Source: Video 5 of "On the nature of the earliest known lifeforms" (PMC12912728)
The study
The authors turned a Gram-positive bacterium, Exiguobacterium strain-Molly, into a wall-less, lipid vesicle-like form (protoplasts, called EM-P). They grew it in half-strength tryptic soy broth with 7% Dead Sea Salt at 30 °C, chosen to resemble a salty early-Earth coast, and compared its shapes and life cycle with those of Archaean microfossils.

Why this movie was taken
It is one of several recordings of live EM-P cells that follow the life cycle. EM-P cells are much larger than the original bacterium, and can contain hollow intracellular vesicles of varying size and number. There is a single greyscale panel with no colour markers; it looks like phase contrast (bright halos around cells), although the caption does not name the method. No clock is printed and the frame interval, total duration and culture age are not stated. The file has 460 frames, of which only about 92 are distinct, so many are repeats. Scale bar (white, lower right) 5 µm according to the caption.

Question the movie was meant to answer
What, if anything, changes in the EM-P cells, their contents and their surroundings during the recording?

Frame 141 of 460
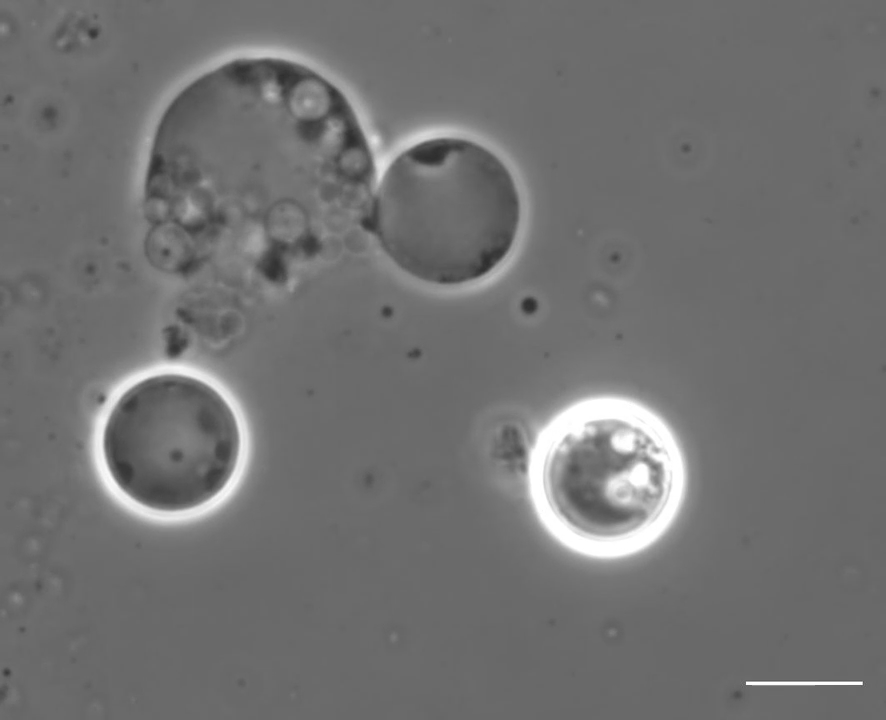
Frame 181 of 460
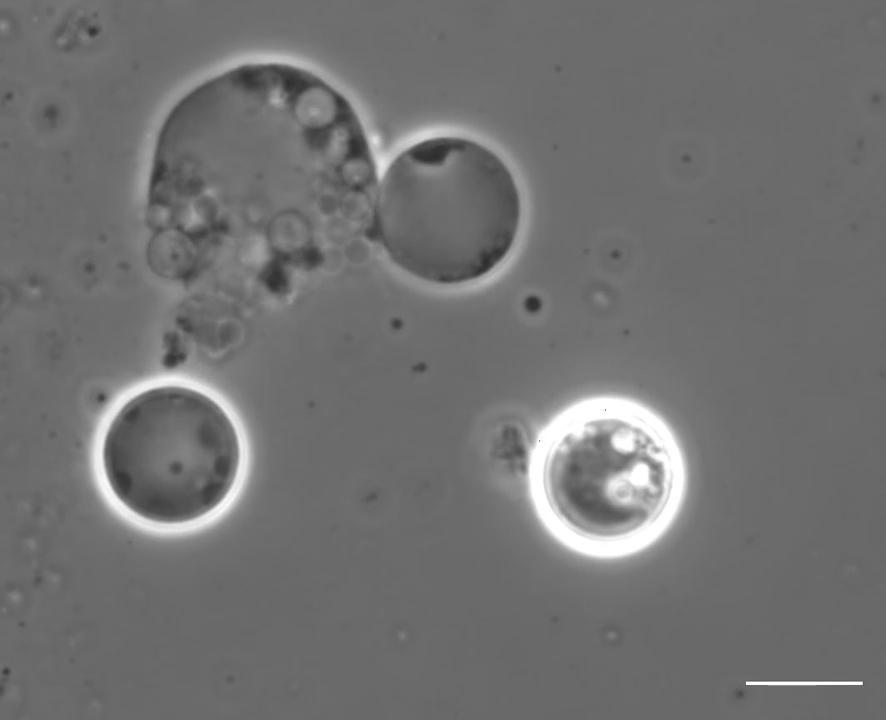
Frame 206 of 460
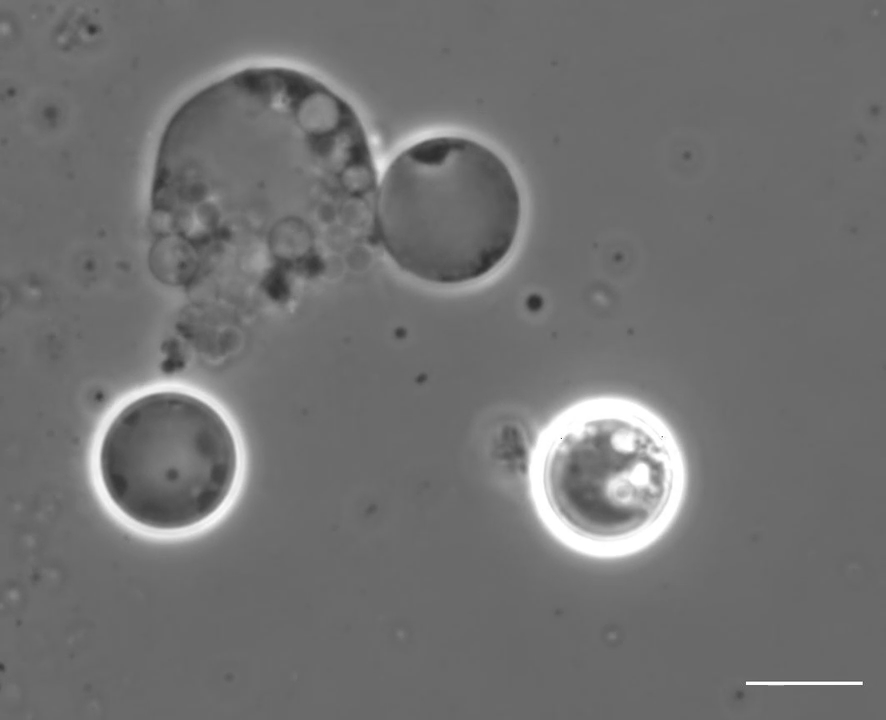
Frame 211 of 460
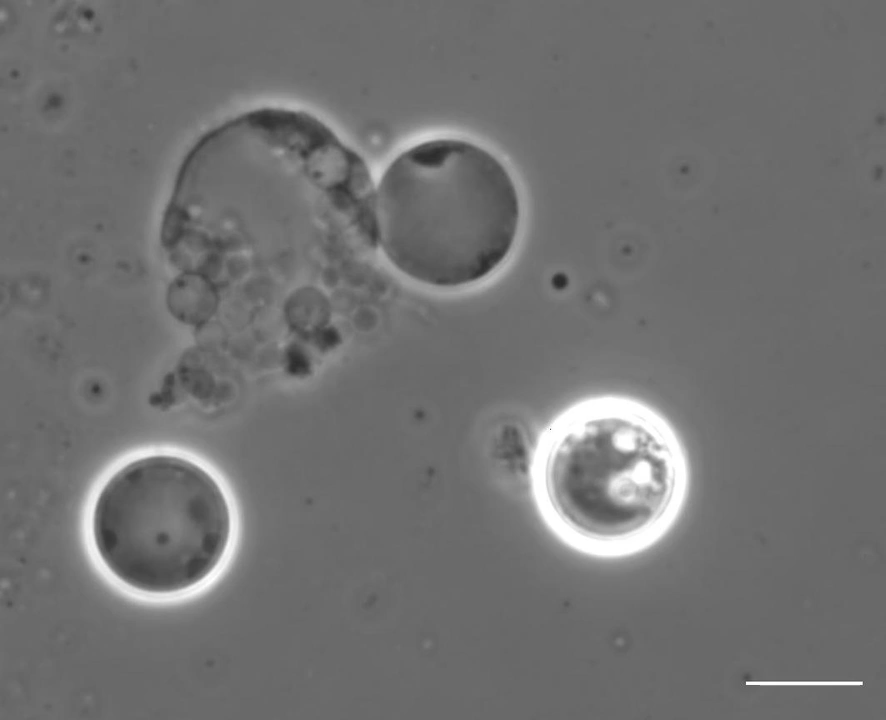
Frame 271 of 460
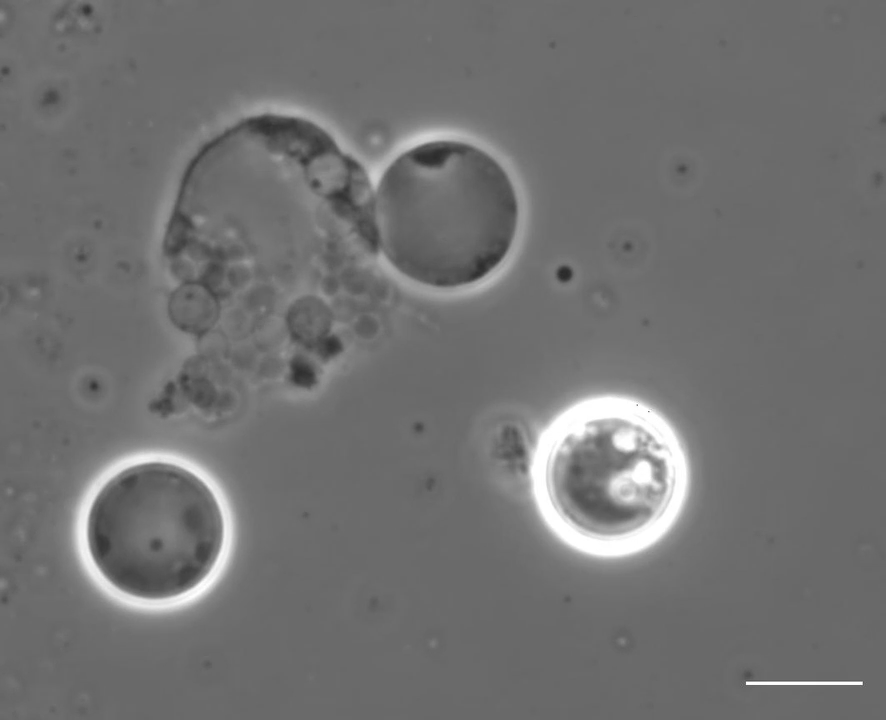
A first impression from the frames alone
The jump is not a scaled-up version of the slow emptying, so a separate event may lie hidden in it. Seen: from frame 1 to 206 the dark body and the hollow sphere travel together, with centre spacing about constant (roughly 4.4-4.6 µm by eye). Across 206-211 the sphere outruns the dark body and the spacing grows to roughly 5.7-5.8 µm. The opened shell's bright halo persists through the slow phase, then weakens in this one step and stays weak. The attached sphere and the haloed cell keep their halos in the same frames, which argues against a global focus change. Inference: if missing frames had only continued the earlier motion, spacing and halo should already have been trending before 206. This weakens the uniform-scaling argument of Note 7. A gap may still exist, but something else probably happened inside it, such as loss of a remaining seal, release of dense fluid, or flattening of the dome.

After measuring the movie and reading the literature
Sudden jump in lysing cell mostly missing footage
A lysing wall-less cell appears to lurch in one frame, but six of eight motion and brightness measures, including a separate bystander cell, jump by about 40 to 78 ordinary steps' worth, so missing footage is the likeliest main cause, while the expelled debris and the shell's halo changed by only about half that and one sustained separation remains unexplained.

A large wall-less cell has opened and is pushing vesicles and a dark clump of debris towards a free hollow sphere. The first reader saw that at 206->211 the sphere leaves the clump behind and the shell's halo weakens, and inferred a separate event inside the jump. The decisive test, time-stamped frames, is unavailable, and this is one jump in one cell.

The jump is real: the largest change in the clip, 7.24 grey levels against about 0.5-1.3 elsewhere. Clump-to-sphere spacing rises from 4.33 to 5.66 um after being flat from frame 141. Two parts of the description fail. Spacing first shrank from 5.38 um as the clump caught up. And the halo did not persist: it had already faded from 92 to 43 grey levels, then went to 30. Three of three halo controls were steady, so global refocusing is not the cause.

Was time missing? I used eight measures as rough clocks. Six of eight (sphere, shell top, three particles, separate haloed cell) give 40-78 ordinary steps; the clump and the halo give 31-34. Distant background decorrelated as over a dozen to more than 40 steps. Deleting known blocks from recorded footage calibrates this: ordinary steps read as about 1 before the gap, and a 20-step deletion read as 14-38 (medians). Clump and halo read lower than the sphere there too. So unequal clocks do not by themselves require a hidden event. Outflow could move nearby particles, but the separate haloed cell agrees.

What speaks against a plain gap? Deleting 12-40 recorded steps never makes spacing grow by more than 0.21 um, against 1.33. The clump lags more in the gap (about 0.45 of the sphere's clock) than in the 20-step pre-gap control (about 0.7). Controls stop at 20 steps, so a 40-80 step gap is extrapolation, and particle A and the halo are poor clocks after the gap. Just after the gap the sphere does pull away at 0.020-0.025 um per step over 5-10 steps; sustained, that needs 53-66 steps, but it was not sustained. A clump joined to the shell could lag behind a free sphere; that tether is inferred. The attached sphere's reversed drift and the halo plateau leave a second release possible, 18% as a novel reading.

Videos 6-8 show the same cell later and Video 9 other cells; none covers the gap. The paper describes lysis and vesicle release, without mention of a cut in the passages read; four figures opened do not plot it. Rupture is known in this system and in L-forms. I conclude: probably mainly a gap in the recording, with a modest unresolved lag.

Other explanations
(1) A distinct fast step inside the missing interval (lost seal, fluid pulse, shell recoil): about 35% as an addition to the gap; about 10% with no appreciable missing time. For: no sustained separation of this size in recorded footage; halo plateaus afterwards; attached sphere's drift reverses (y -5.8 to -3.1 px) and shell fit radius goes 116 -> 104 px. Against: all could change over tens of unseen steps; the separate haloed cell moves 2 px on its earlier heading; sphere speed afterwards shows no large burst tail. Seal, dense fluid and dome flattening were not tested separately.
(2) Global focus change: about 5%. 3 of 3 halo controls steady.
(3) Local height change or flattening of the shell: about 40% as a contributor to halo loss, not to spacing. Fading began at frame 1. No z-data.
(4) Stage shift or crop change: under 3%. Objects move in different directions while the attached sphere moves under 3 px.
(5) Tracking error: under 3%. Seen by eye and in two spacing measures.

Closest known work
Nearest: PMC10963365 (opened in passages), same EM-P system: daughter cells released by rupture of cell or vesicle membrane, and lysis without release. Same: rupture and debris. Differs: no stepwise kinetics in the passages returned. What is left as new: only the unexplained lag of the debris behind the sphere across the gap, in one cell, which is not established as a biological event.
PMC3368840 (opened in passages): Listeria L-form mother cells collapse and release intact vesicles; freshly released ones have low phase contrast. Differs: species; no two-stage emptying in the passages.
PMC4834629 (opened in passages): fast explosive lysis in Pseudomonas. Differs: walled cells, endolysin, seconds.
PMC5123018 and PMC7264237: search results only, not opened.

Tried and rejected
First dark-body template slid off the body to the sphere's halo; replaced by a threshold centroid. First halo script crashed, rerun. Nearest-neighbour particle MSD saturated and broke links; replaced by four hand-seeded particles, of which D moved too little to be a clock. The mid-field patch decorrelates fast through flow; not used. A narrower 50-65 step estimate from one window size was widened to 40-80 after calibration. The strict reading that unequal clocks prove an event was rejected: known deletions also give unequal clocks. Video 6 match hit a scale limit, rerun.

